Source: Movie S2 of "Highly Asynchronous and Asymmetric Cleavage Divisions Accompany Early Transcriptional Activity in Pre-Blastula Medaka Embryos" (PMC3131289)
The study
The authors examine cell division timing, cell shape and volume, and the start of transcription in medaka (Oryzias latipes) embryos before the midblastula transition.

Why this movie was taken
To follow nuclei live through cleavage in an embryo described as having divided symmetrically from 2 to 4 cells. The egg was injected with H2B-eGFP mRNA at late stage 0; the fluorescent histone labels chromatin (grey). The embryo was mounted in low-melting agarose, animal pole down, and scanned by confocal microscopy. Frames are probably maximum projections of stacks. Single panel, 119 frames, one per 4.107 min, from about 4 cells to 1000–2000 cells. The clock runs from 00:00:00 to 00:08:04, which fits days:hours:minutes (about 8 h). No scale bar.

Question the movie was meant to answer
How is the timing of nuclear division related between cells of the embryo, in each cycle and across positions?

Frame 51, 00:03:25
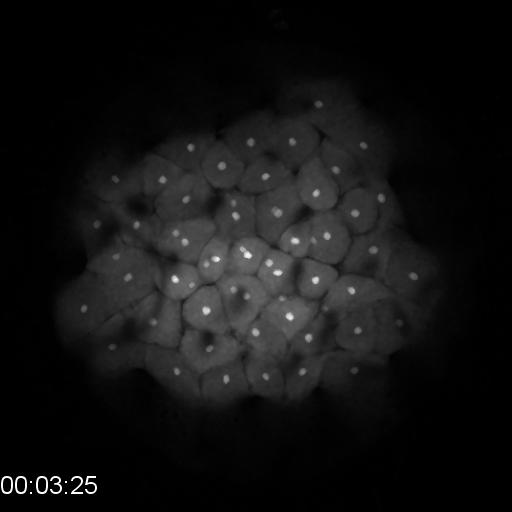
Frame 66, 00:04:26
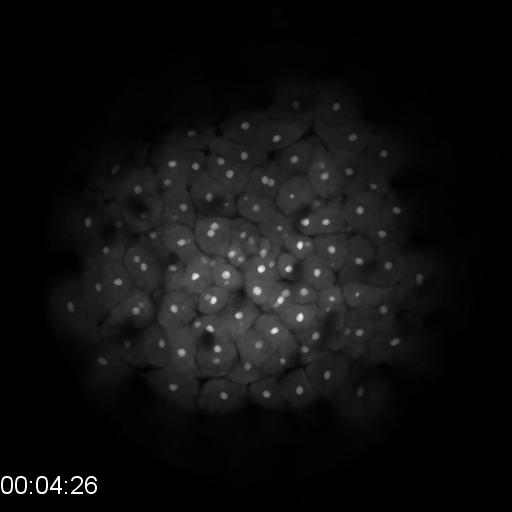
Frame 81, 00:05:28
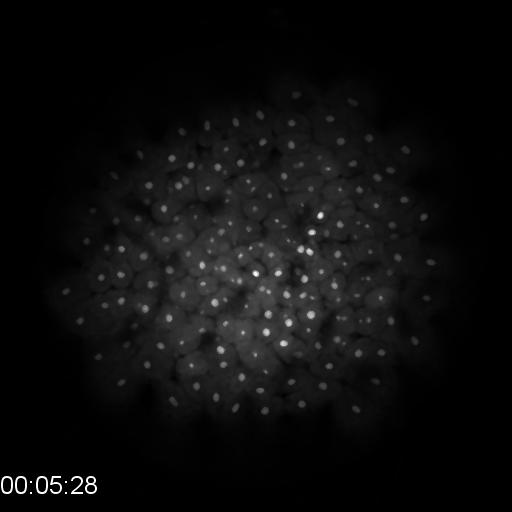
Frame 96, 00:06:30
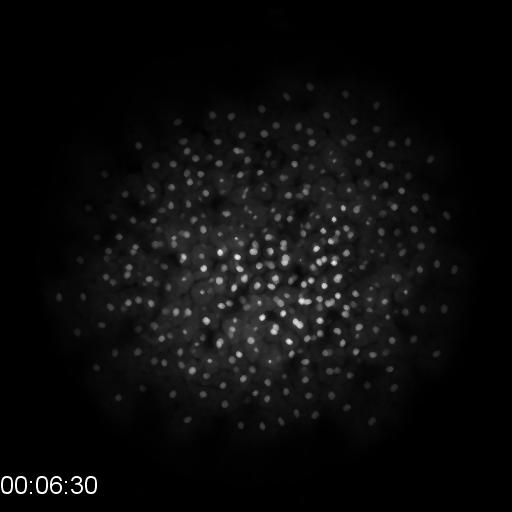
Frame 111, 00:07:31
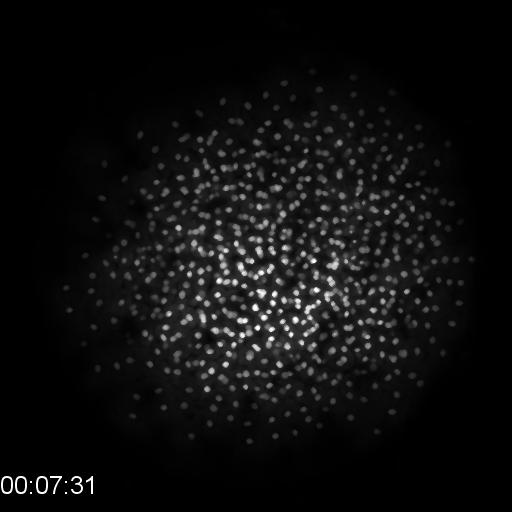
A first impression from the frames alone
Centre-to-margin order reverses, as if two timing rules replace each other. From the sixth to ninth rounds, small inner cells condense before the larger marginal cells. In the tenth the centre no longer leads as a zone, and by frame 119 most marginal nuclei are small while much of the centre is still large. A fixed head start cannot give this; central cycles must have lengthened more than marginal ones. Nuclear-to-cytoplasmic ratio models predict that smaller cells slow first, so the late reversal fits them, while the early order (larger marginal cells late) needs another cause such as a gradient or accumulated clock differences. That small cells slow first here is inference, since volumes were not measured.

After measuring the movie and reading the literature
Central cells lose their lead as timing scatters
In one medaka embryo the central cells divide first for several rounds, but in the eleventh round their timing scatters so widely that, when the recording stops, a quarter to two fifths of the followed central cells have not begun although nearly all edge cells have.

What could not be tested comes first: there are no cell volumes, depths or lineages, the last round is unfinished, and one embryo carries the result.

The early pattern is plain. In rounds 6-9 central nuclei condense before marginal ones (rho -0.41 to -0.62), by two to three frames (8-12 min) in rounds 7-9. This is the source paper's own result, shown for this embryo in Fig S2.

The late pattern is real but is not a simple reversal. In round 10 the centre still leads by about three frames in the median, with more than doubled spread. In round 11 central nuclei start first: at frame 114 no marginal nuclei are small against 19-28% further in, though 12-16% of inner detections were already small at frame 112. The margin condenses nearly together and overtakes at frame 117. At frame 119 about 72 of 78 marginal nuclei are small against about 73 of 169 in the innermost zone. Medians do not differ clearly: all tracks put the inner zones slightly earlier, isolated nuclei slightly later. Some 19-28% of inner tracks, or 38% of 88 isolated central ones, never condense on film, against 1% of 69 at the margin.

The reader's deduction that central cycles lengthened more is partly supported. Among isolated nuclei, interphase is longer at the margin in round 9 (7.4 vs 6.1 frames) and in the centre in round 11 (10.7 vs 9.0, CI of difference 0.75-2.98). Over all tracks the round 11 trend is not significant (rho 0.08, p=0.11). Selection acts in both directions, and marginal timing also broadens, only less.

The rule that smaller cells slow first is not established. At matched age the nuclear-area link is positive in rounds 8-9, negative in round 10 and absent in round 11. Late nuclei are somewhat brighter, so a layer difference hidden by projection remains open, as does a yolk-linked margin on a shared clock.

Movie S3 gives weak support: in one round the left edge leads the interior by nearly four frames, the previous round does not show it, and the next was too poorly tracked. Movie S1 ends too early.

In the text passages and figures examined, the paper's division-timing analysis stops at cycle 9; Fig 2, S1 and S4 were not opened. Zebrafish waves are known to break into local patterns at cycles 10-11, and medaka cycles slow near this stage. The best reading is a familiar loss of synchrony with a zone difference not found described for medaka.

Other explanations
These can coexist, so likelihoods do not sum to one.
1. Smaller cells slow first (nuclear-to-cytoplasmic ratio): about 25%. For: round 10 area trend. Against: round 11 fixed-age trend absent; early and late nuclei intermingle. Volumes untested.
2. Layers: superficial and deep cells on different clocks, mixed by projection: about 35%. For: late central nuclei brighter at frame 112 (AUC 0.66; late fraction 0.16/0.32/0.39 in dim/mid/bright thirds). Against: no sharpness difference (AUC 0.46); isolated-only contrast rho 0.16, p=0.07. Depth untested. A single clone is unlikely: neighbours agree weakly (rho 0.22), and the round 10 pattern barely predicts round 11 (rho 0.14).
3. Margin is special: cells joined to yolk, or becoming yolk syncytium, keep a shared clock: about 40%. For: coherent ring. No membrane marker, untested.
4. Random clock differences accumulating without a zone effect: about 25%. For: spread grows at the margin too, and all-track duration shows no significant zone trend in round 11. Against: isolated-nucleus durations, and the far larger central spread.
5. Detection artefact in the crowded centre: about 15% for the whole effect. For: 12-16% of inner detections are already 'small' at frame 112, and merged nuclei inflate early central falls. Against: strips and isolated nuclei agree on late central nuclei.
6. H2B-eGFP load or light slowing bright nuclei: about 10%; cannot be separated from depth here.

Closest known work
Nearest: PMC13680386 (opened, passages): zebrafish, single-cell; waves in cycles 8-9 become chaotic local patterns in cycles 10-11, synchrony drops sharply at cycle 10. Same change, better measured. What is left as new: medaka, live, and a coherent margin overtaking a scattered centre; no such crossover in the passages read (yolk-syncytial nuclei excluded there).
PMC3131289 (source, passages): centre-first waves to cycle 9, earlier central transcription; not the later rounds.
PMC11315934 (opened): medaka cycles lengthen gradually then sharply; embryo average in the passages read, no zones.
PMC13079308 (opened): review citing Chen et al. 2019 (not opened) for a cell-size-dependent spatial pattern of genome activation in Xenopus; transcription, not division order.
PMC4309120 (abstract only): cites post-MBT Xenopus cycle duration scaling with cell size.
From memory only: Kane and Kimmel 1993, Kane et al. 1992 on zebrafish lengthening and mitotic domains.

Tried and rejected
Zone area curves: good for cycle timing, too coarse for order, unreadable for S3. First detector counted cytoplasmic texture in early rounds; contrast and size filters added. All-track round 11 medians keep the inner zones slightly earlier (115.6-115.9 vs 116.6); isolated nuclei put the centre slightly later, so neither a lead nor a reversal of medians is claimed. Size rule: rejected for round 11 after age matching. Single clone: rejected as weak. Earlier draft said the margin does not broaden; it does, SD 0.72 to 1.40, and this is corrected. Late central nuclei being already in the next interphase: unlikely, since fall to next rise takes about 9-10 frames in the medians and these tracks never condensed.

